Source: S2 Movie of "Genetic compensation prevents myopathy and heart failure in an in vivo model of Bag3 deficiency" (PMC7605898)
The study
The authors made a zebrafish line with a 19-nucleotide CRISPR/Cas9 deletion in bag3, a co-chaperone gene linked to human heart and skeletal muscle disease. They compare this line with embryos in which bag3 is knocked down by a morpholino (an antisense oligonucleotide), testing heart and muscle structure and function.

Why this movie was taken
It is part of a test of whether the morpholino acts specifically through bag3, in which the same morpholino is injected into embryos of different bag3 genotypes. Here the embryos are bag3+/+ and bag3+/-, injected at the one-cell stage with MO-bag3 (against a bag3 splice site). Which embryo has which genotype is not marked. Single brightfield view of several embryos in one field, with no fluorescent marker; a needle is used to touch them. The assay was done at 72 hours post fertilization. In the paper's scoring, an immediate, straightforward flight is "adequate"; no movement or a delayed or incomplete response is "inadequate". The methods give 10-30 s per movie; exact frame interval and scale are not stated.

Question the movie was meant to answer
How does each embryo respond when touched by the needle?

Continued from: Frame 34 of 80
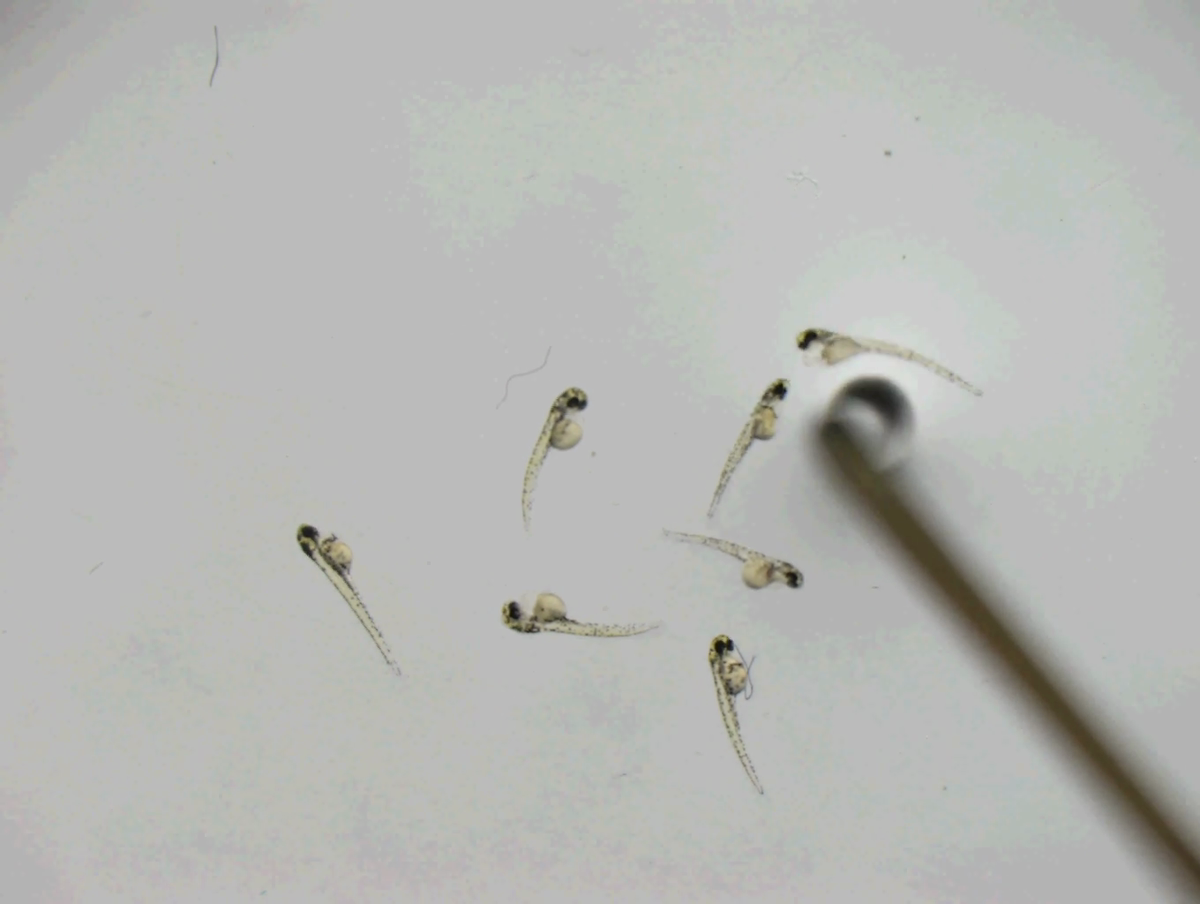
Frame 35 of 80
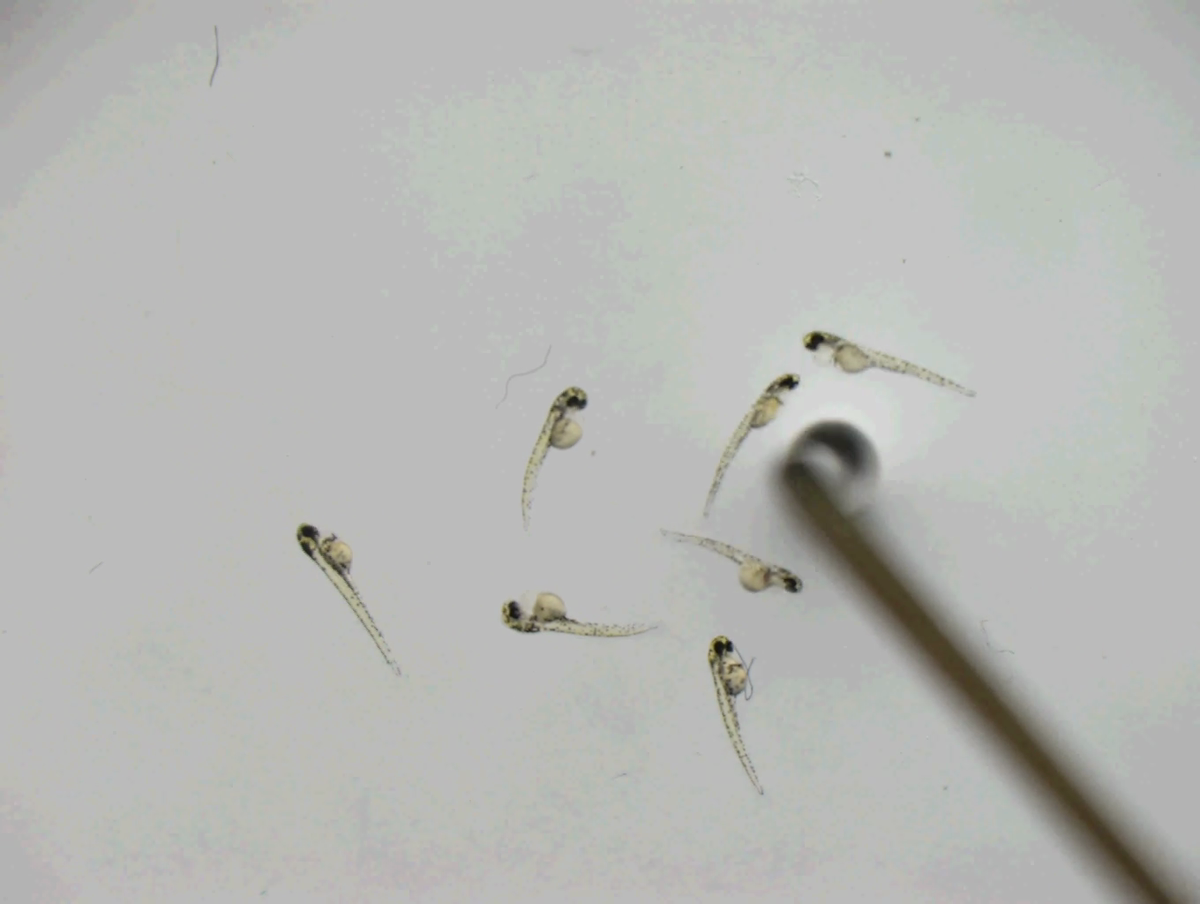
The first embryo is now left alone and shows that its myotomes had not been holding a bend. Once the needle moves off, its trunk and tail lie nearly straight again and its yolk regains a round outline within one frame interval, while its head stays almost where it was. A muscle relaxing could straighten the trunk, but it would not reshape the yolk at the same moment, so this supports refraction at the dimpled surface. The straight body still lies turned by roughly 15-20 degrees from its direction before probing, so it was also rotated for real, probably by needle or water. It has still not swum away and remains probably inadequate, provided its skin was touched.

The needle now sits just beside the second embryo, near its yolk and trunk, without clearly touching it. This embryo's head tilts slightly and its trunk looks a little more curved, but the tail stays nearly in place and there is no swim. A small distortion or water movement explains that better than an escape, so its sensory-to-muscle pathway has not yet been tested. The other five embryos stay essentially still.

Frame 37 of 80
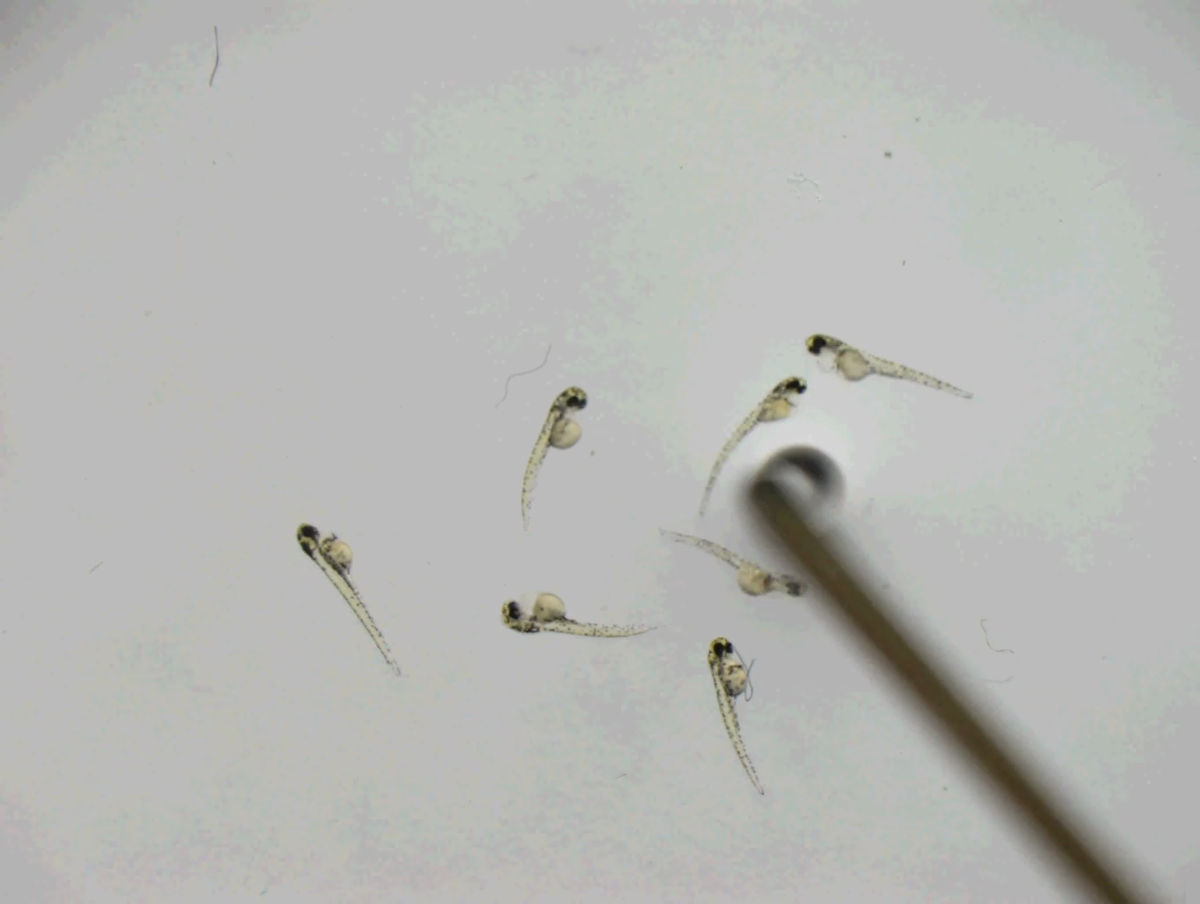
The second embryo gives no escape as the needle slides from beside its yolk to beside its mid-trunk. Its trunk bows gradually over the two intervals, but head and tail tip move only a tiny fraction of a body length. The arc deepens in step with the needle's approach, and the yolk flattens on the side facing the tip. Myotomes cannot flatten yolk this way, so the curve is probably the same surface refraction seen around the first embryo, perhaps with slight displacement by water; a weak contraction hidden within it is not excluded.

A gap still seems to separate tip from trunk, so the touch-sensitive Rohon-Beard neurons may not have been stimulated and this embryo cannot yet be scored. The first embryo stays where it was left, with no delayed swim. The embryo whose head now lies at the blurred edge of the needle shaft also keeps its position, and its dimmed head is probably just shaded. The other four remain still.

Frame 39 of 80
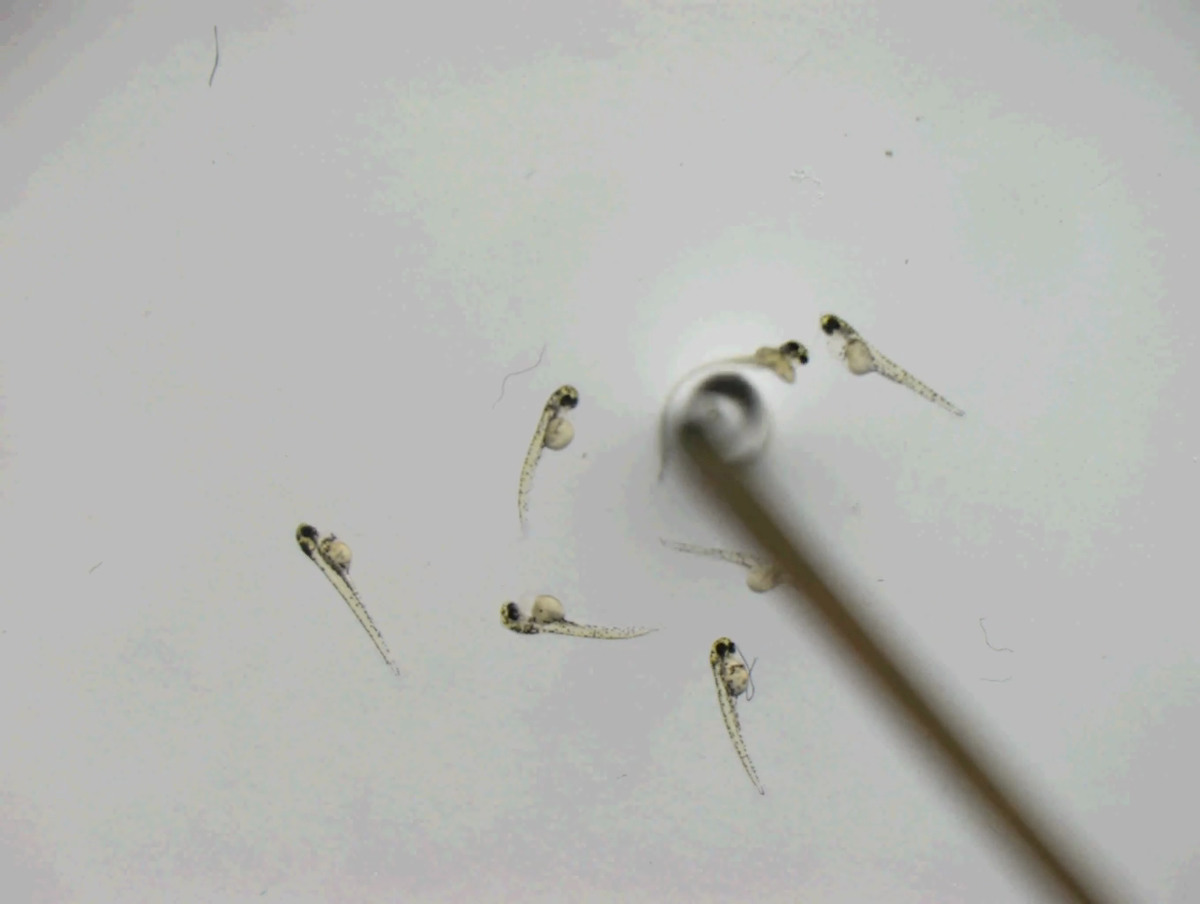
The second embryo wraps around the needle rather than fleeing, though this is its largest displacement so far. As the needle reaches and then passes over its mid-trunk, its head and tail tip shift by up to about a quarter of a body length, its heading turns, and its trunk arcs along the rim of the dimple. A touch-evoked C-bend usually contracts myotomes opposite the stimulus, bowing the body away from it: in younger embryos touched with a needle, every turn was contralateral (PMC4904276). This arc is concave toward the tip and the yolk is distorted too. Refraction plus pushing therefore seems likelier than a muscle-driven escape, but a contraction hidden within the arc is possible. Contact is now more plausible, so its response can begin to be judged.

The first embryo pivots by about 15 degrees between the last two frames while staying straight, nearly back to its direction before probing, and its head shifts by about a seventh of a body length. The dimple is far from it, so this is real movement. It happens in the same interval as the second embryo's shift and both heads move away from the advancing needle, so a shared push of water is likelier than a delayed escape. The embryos farther from the needle stay essentially still.

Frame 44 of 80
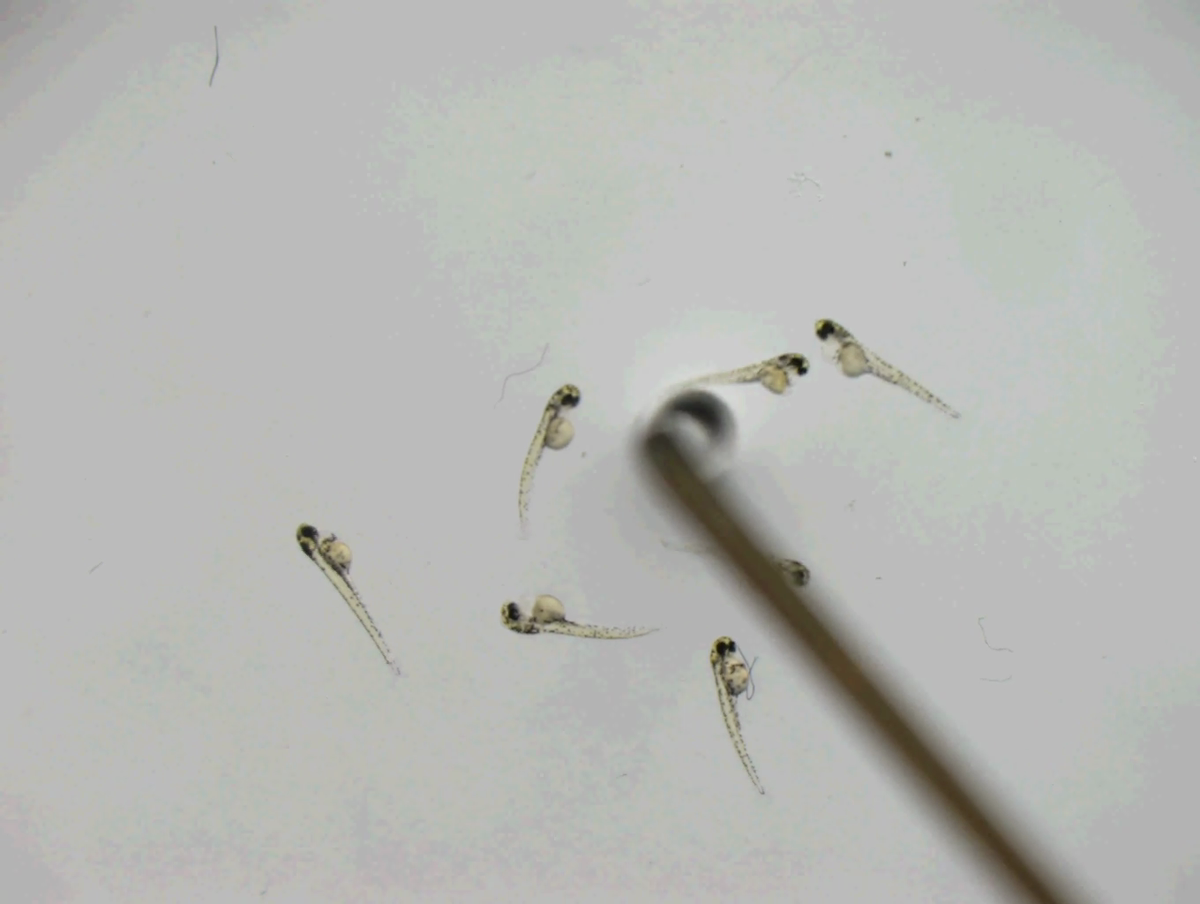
The second embryo still does not escape, even with the needle lingering beside and then over its rear trunk and tail for five more frames, probably around a second or two. Its head shifts only slightly and no swim carries it off, so its myotomes have produced no sustained tail beating. As the tip slides toward the tail, the front trunk straightens gradually and the yolk looks rounder again. Muscle relaxation could straighten a trunk but would not restore yolk shape, so much of the earlier arc was probably surface refraction, as in the first embryo. The tail is now largely hidden, and a weak twitch there could be missed.

If skin was touched, this embryo too is heading toward an inadequate response, which fits bag3-depleted muscle but also failed sensory or motor drive. The first embryo shifts only slightly. The embryo beneath the shaft keeps its place, its yolk becoming hidden and its head exposed as the shaft moves. The other four remain still.

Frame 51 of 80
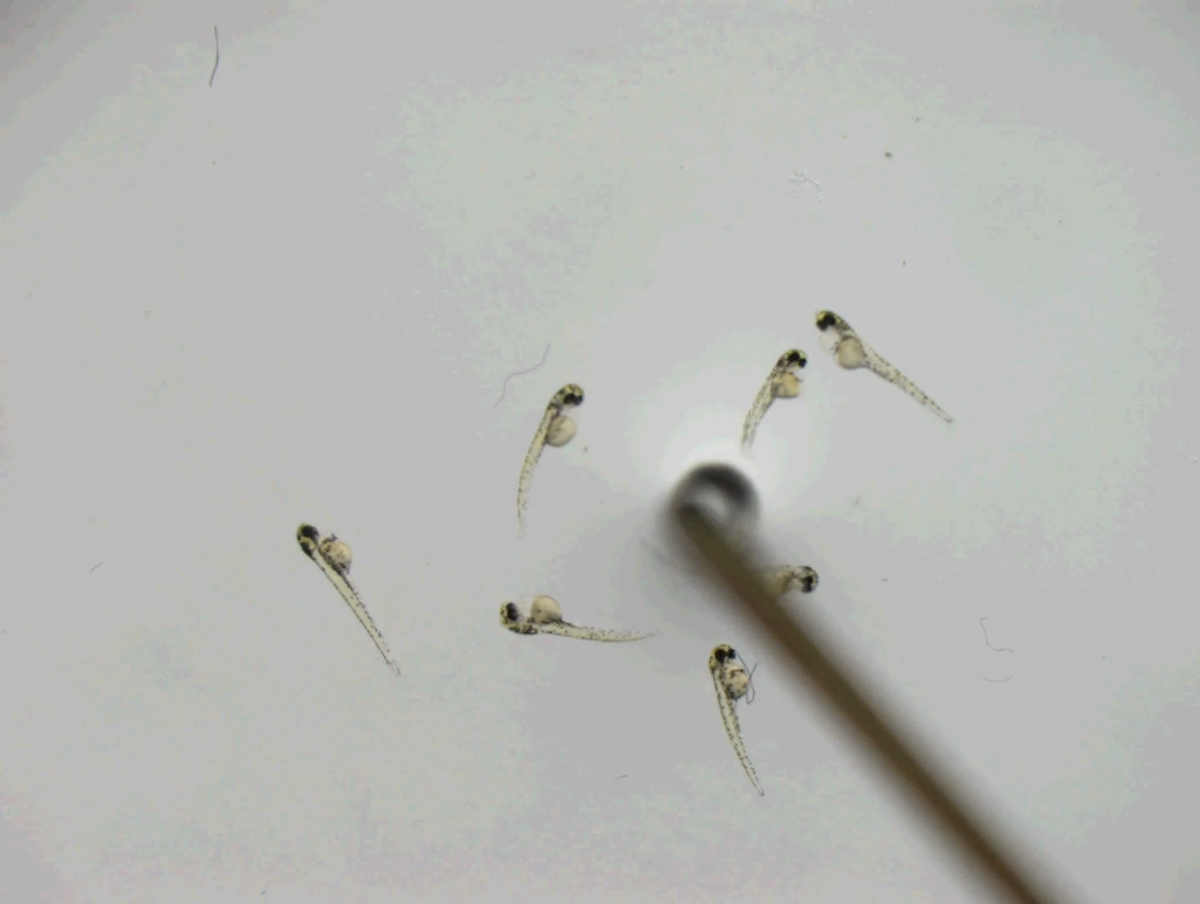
The second embryo's trunk swings back to the direction it had before it was probed, without launching a swim. Over seven frames, probably one to a few seconds, the head stays nearly in place while the visible trunk turns toward the embryo under the shaft. The swing begins when the needle crosses the hidden rear trunk and the tail reappears curved around the tip's other side, then continues in small steps as the needle moves back. A myotome-driven escape would bend fast, then beat the tail side to side and carry the head forward; none of this is seen.

The dimple pushes the body's image away from the tip, so a tip that changes sides makes the trunk appear to swing. The visible trunk now lies within several degrees of its resting direction and the yolk looks round, so much of the earlier turn and of this return was probably optical, with some passive pushing. Slow, weak contraction cannot be excluded. If skin was touched, the response looks inadequate, without showing whether muscle or neural drive failed. The first embryo pivots slightly, unbent; the others show no flight.

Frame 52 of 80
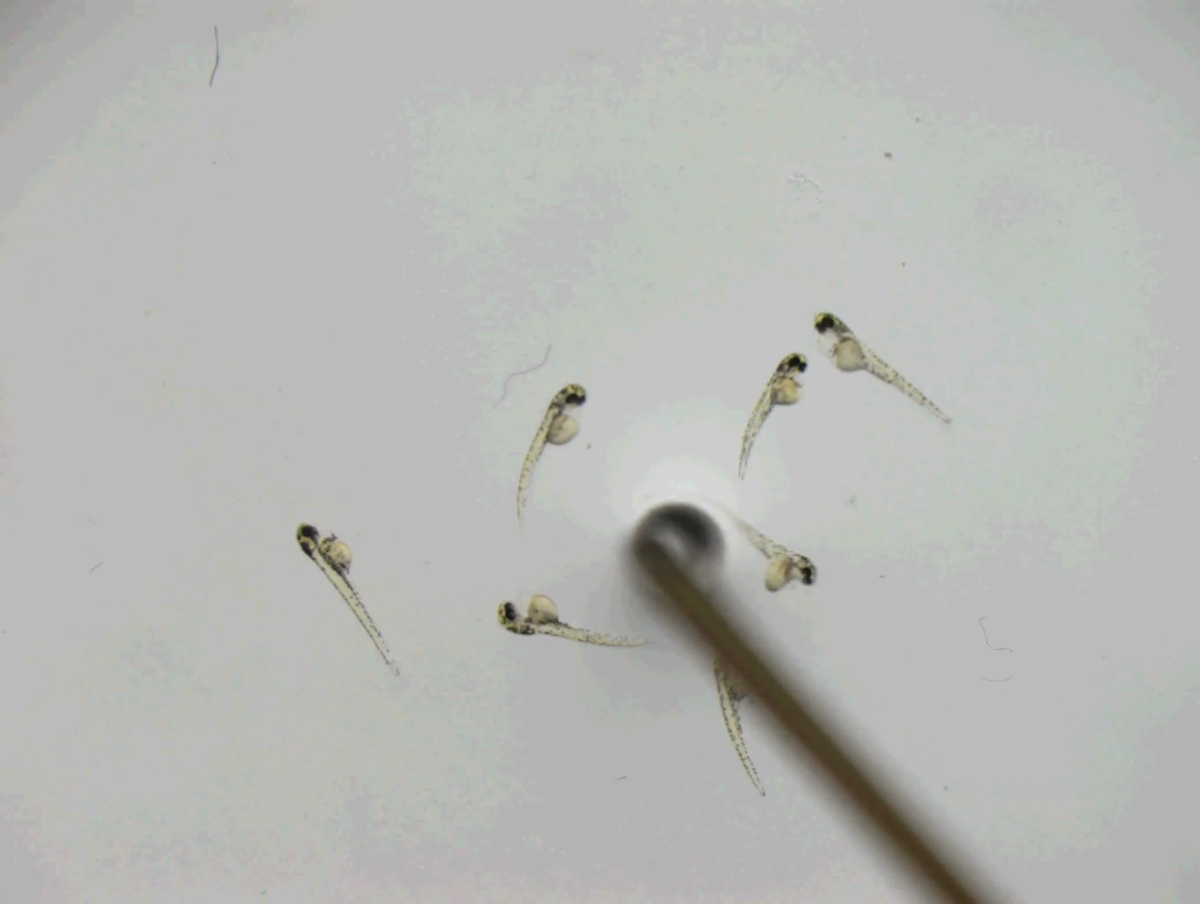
The second embryo ends its turn of probing without fleeing. Once the needle leaves, its whole tail is exposed, only gently curved, with head and yolk almost where they were a frame earlier. The tail's earlier wrap around the tip was therefore mainly refraction. Its body axis matches its direction before probing to within a few degrees, so no lasting turn about the head remains. Its head, however, stays about a fifth of a body length from its starting place, a real shift and probably a passive one. No swim follows, so it would probably score inadequate if its skin was touched, with neural and muscle failure still inseparable.

The needle has moved toward the tail of the third embryo, the one previously under the shaft. Its head stays nearly in place. Its trunk and yolk are newly uncovered, so their appearance is not evidence of a bend, and its tail fades into the bright rim beside the tip. Whether its Rohon-Beard neurons have been stimulated is unclear, so it cannot be scored yet. The other embryos show no flight, though the shaft now covers one embryo's head.

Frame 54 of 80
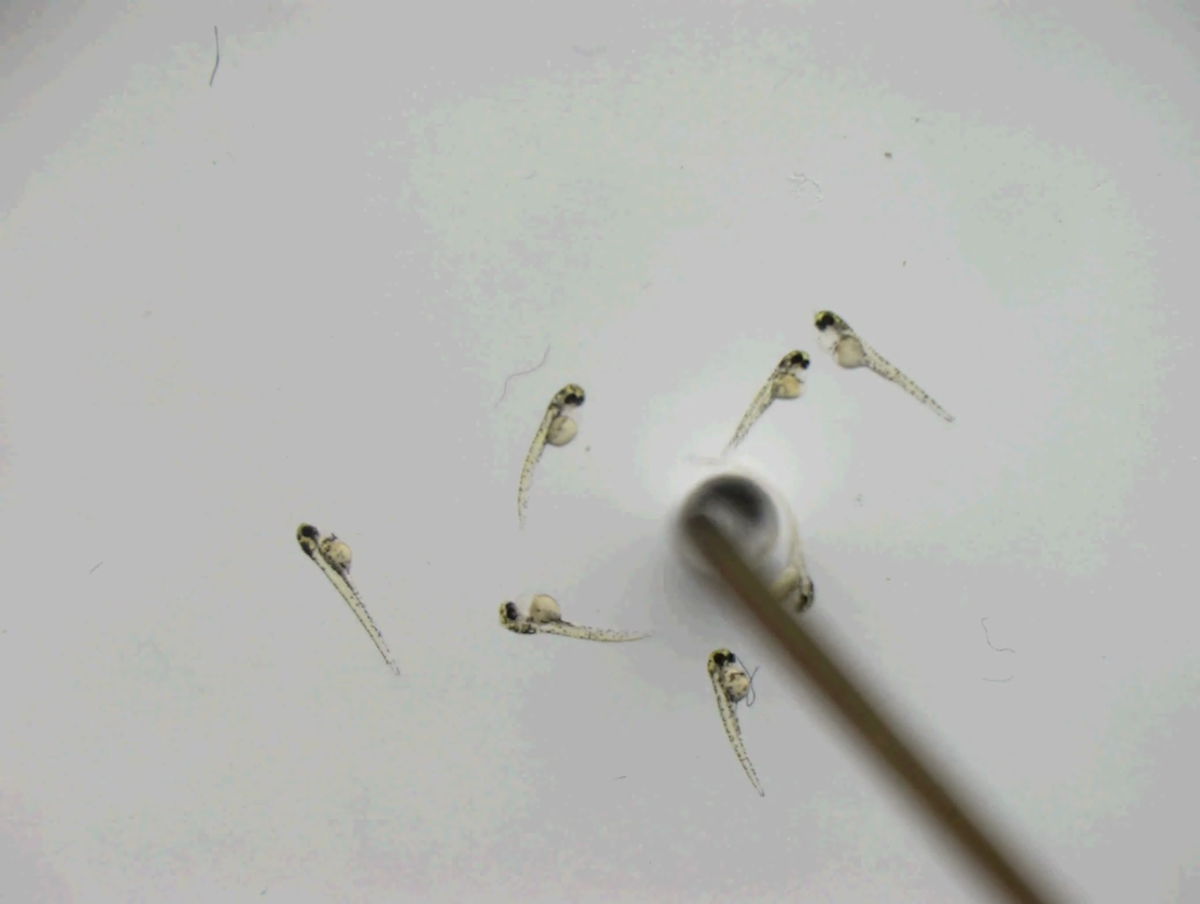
The third embryo is now being probed and bends around the needle rather than fleeing. Over two intervals its trunk steepens and arcs along the dimple's rim as the tip moves alongside, while its head shifts by roughly a fifth of a body length and turns slightly. The arc is concave toward the tip and the yolk is drawn out of its round shape, as in the first two embryos. Myotome contraction would not deform yolk this way, so refraction plus a push from needle or water is likelier than a C-bend. A contraction hidden in the arc remains possible, and no swim has followed, but with contact uncertain and probing just begun, the embryo cannot yet be scored.

The second embryo's tail looks straighter and shorter where it meets the dimple, again probably optical, since its head barely moves and it makes no delayed escape. The embryo whose head was under the shaft is uncovered in place, and the other four stay essentially still.

